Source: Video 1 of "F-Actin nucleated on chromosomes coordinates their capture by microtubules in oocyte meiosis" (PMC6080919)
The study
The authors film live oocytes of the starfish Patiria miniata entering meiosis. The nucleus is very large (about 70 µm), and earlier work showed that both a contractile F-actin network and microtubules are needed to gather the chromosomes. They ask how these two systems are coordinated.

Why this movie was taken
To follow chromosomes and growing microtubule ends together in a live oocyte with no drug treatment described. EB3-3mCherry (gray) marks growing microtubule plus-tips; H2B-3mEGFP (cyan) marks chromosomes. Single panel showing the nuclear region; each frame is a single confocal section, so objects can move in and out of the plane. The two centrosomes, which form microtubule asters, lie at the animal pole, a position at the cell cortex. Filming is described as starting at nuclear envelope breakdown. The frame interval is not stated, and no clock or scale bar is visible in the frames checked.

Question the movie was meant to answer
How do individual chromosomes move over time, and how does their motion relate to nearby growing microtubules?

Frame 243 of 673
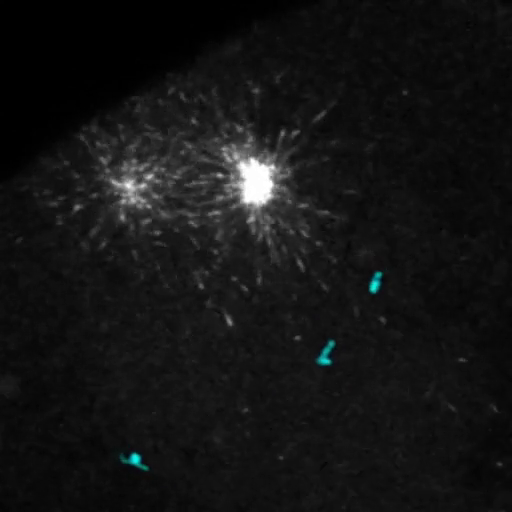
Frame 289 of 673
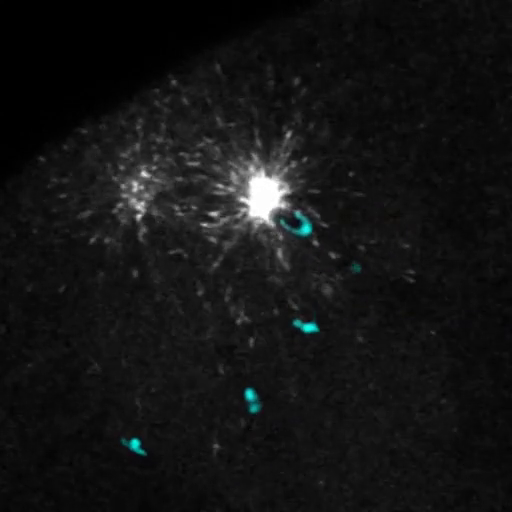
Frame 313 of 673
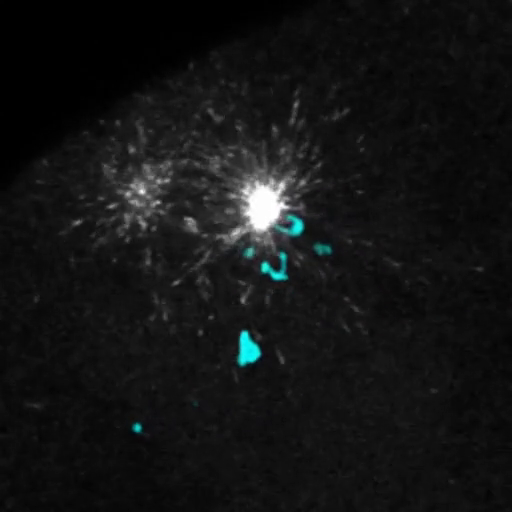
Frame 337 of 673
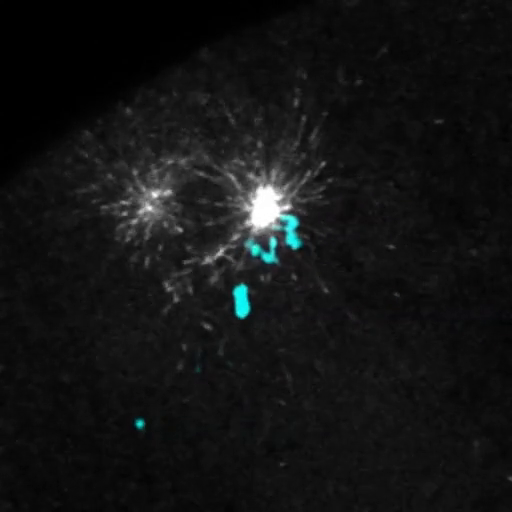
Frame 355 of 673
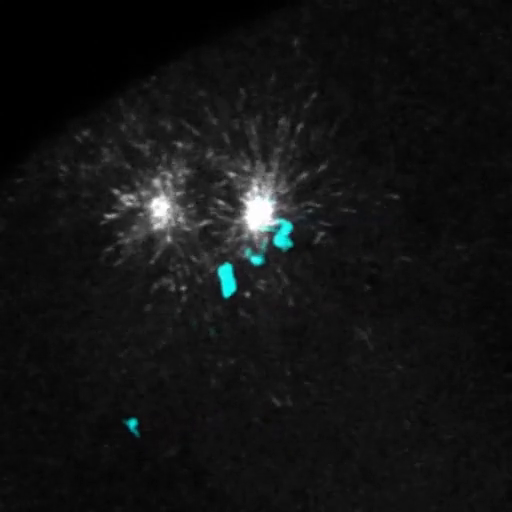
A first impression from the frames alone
Chromosomes at very different distances speed up almost together, like a shared release or pulse. Frames: the middle chromosome and the one behind it start fast poleward runs within a few frames of each other, although one is much farther from the brighter centrosome and has few comets nearby. The lateral chromosome restarts soon after, and even the deepest one moves briefly faster. Knowledge: search-and-capture by growing tips should give scattered start times that depend on distance. Actin patches on starfish chromosomes are reported to block early kinetochore-microtubule contact. Inference: a cell-wide switch, such as loss of these patches, cell-cycle signalling or a pulse of actin contraction, may make all chromosomes competent at once. The unequal speed gain, large near the asters and small for the deepest, argues against a simple change in frame timing.

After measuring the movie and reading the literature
Egg chromosomes start fast runs nearly together
In one starfish egg, two of four tracked chromosomes began fast runs at almost the same moment and the other two sped up within seven seconds, but the source paper already plots these tracks and explains loosely synchronous capture by loss of an actin coat.

What cannot be tested comes first: this movie has no actin label, no kinetochore label and no depth, so the cause of any shared timing is untested here. In the one other oocyte I could measure, the surge within seconds did not repeat (0 of 1).

Starfish oocytes gather chromosomes in two steps: a contracting actin network brings them slowly inward, then microtubules capture them and dynein carries them quickly to the poles. The first reader saw chromosomes at different distances speed up almost together and proposed a cell-wide release.

The observation holds for 4 of 4 tracked chromosomes in one oocyte. The middle one, 19 µm out, and the one behind it, 25 µm out, begin fast runs at 9.74 and 9.73 min after nuclear envelope breakdown. The deepest gains mildly at 9.80 min and the lateral one resumes at 9.84 min. The cortex stays put and displacements converge, so stage movement is unlikely.

Only 2 of the 4 are captures at that moment. The lateral chromosome had begun its fast run at 8.88 min, and the deepest was captured only at 10.76 min. Two of four random onsets this close has about a one-in-four chance. A joint test of three tracks gives p about 0.02, but two of three pairs are not significant and the window was chosen afterwards. In Video 3 at most three of 17 speed steps share ten seconds, as jittered times give; an inserted burst of four would have been detected.

The source paper already has this. Fig. 1C plots this movie, including the two dots at 9.77 and 9.83 min, the restart and the small advance. Its central claim is that coordinated loss of actin patches permits loosely synchronous capture, and it reports earlier capture after acute actin disassembly. Patches reach background near 8 min while captures continue to about 12 min, which suggests a permissive window, not a trigger. Some captures in Fig. S3B occur with local actin signal still high, so the gate is not strict, though that marker also labels the network.

One residue remains: the uncaptured deep chromosome advances briefly while neighbours run. Captured chromosomes can drag actin (Fig. 3C), but during the lateral chromosome's earlier run the deep one did not respond. Coupling is therefore a weak guess from one event. The finding is real, ordinary for this system and already published.

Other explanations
(1) Mechanical coupling through the actin network, for the deep chromosome's brief speed-up (about 12%). For: coincides with neighbours' runs (4.4 µm/min in 9.74-10.2 min, 1.2 afterwards); Fig. 3C,D shows a captured chromosome dragging actin and the network collapsing. Against: during lateral's first run (8.88-9.45 min, 9.9 µm/min), with the aster already moving in at 2.7, deep stayed at 1.2 µm/min, so 1 of 2 run episodes gives a response; aster-track correlations are modest (0.39-0.57).
(2) Cell-wide switch or contraction pulse within seconds (about 7%). For: four speed-ups in 7 s, post hoc p about 0.02. Against: 2 of 4 chromosomes have their real capture 0.9-1.0 min away; no burst in Video 3; smooth constant-speed contraction in Bun et al..
(3) Growing microtubule reach, setting onsets by contact (about 8%; overlaps the best explanation). Comets 10-20 µm from the aster rise from about 17 (7.85 min) to 38 (9.75 min) per frame, no step. Against: the farther 'behind' starts no later than 'middle'.
(4) Stage, timing or focus artefact (about 3%): opposed by; z drift not excluded.

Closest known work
PMC6080919 (source; opened): nearest. Same movie, same onsets plotted, same patch-release explanation, and the acute actin-disassembly test the first reader proposed. Left over as unremarked: one brief speed-up of one uncaptured chromosome, visible in Fig. 1C.
PMC5788506 (Bun et al. 2018; passages opened): smooth isotropic actin contraction at constant pairwise speed; argues against a pulse; no capture timing in the passages read.
PMC10014578 (passages opened): restates that starfish actin patches block early attachment; porcine oocytes lack them.
PMC6080928 (commentary on the source): not available.

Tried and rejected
A check's velocity, bump, correlation and shift-test outputs used an unset derivative order (smoothed distance, not speed) and are discarded; a check repeats them. Its onset fits are unaffected. First Video 3 tracking picked up the panel divider; redone in a check, where the latrunculin half still failed (5 tracks, wrong pole). In a check the 'behind' speeds before 9.72 min are inflated by smoothing at the track start and are not used. Comet counts near chromosomes rest on 5-15 frames: 'behind' 0-0.14 within 2.5 µm before onset and 0.71 after; middle 0.86 before and 1.86 after; deep had no clear rise before its real run (0.38-0.71). Too sparse to time contact. The deep chromosome's direction (11 degrees off the right aster) does not separate drag from poleward pull.

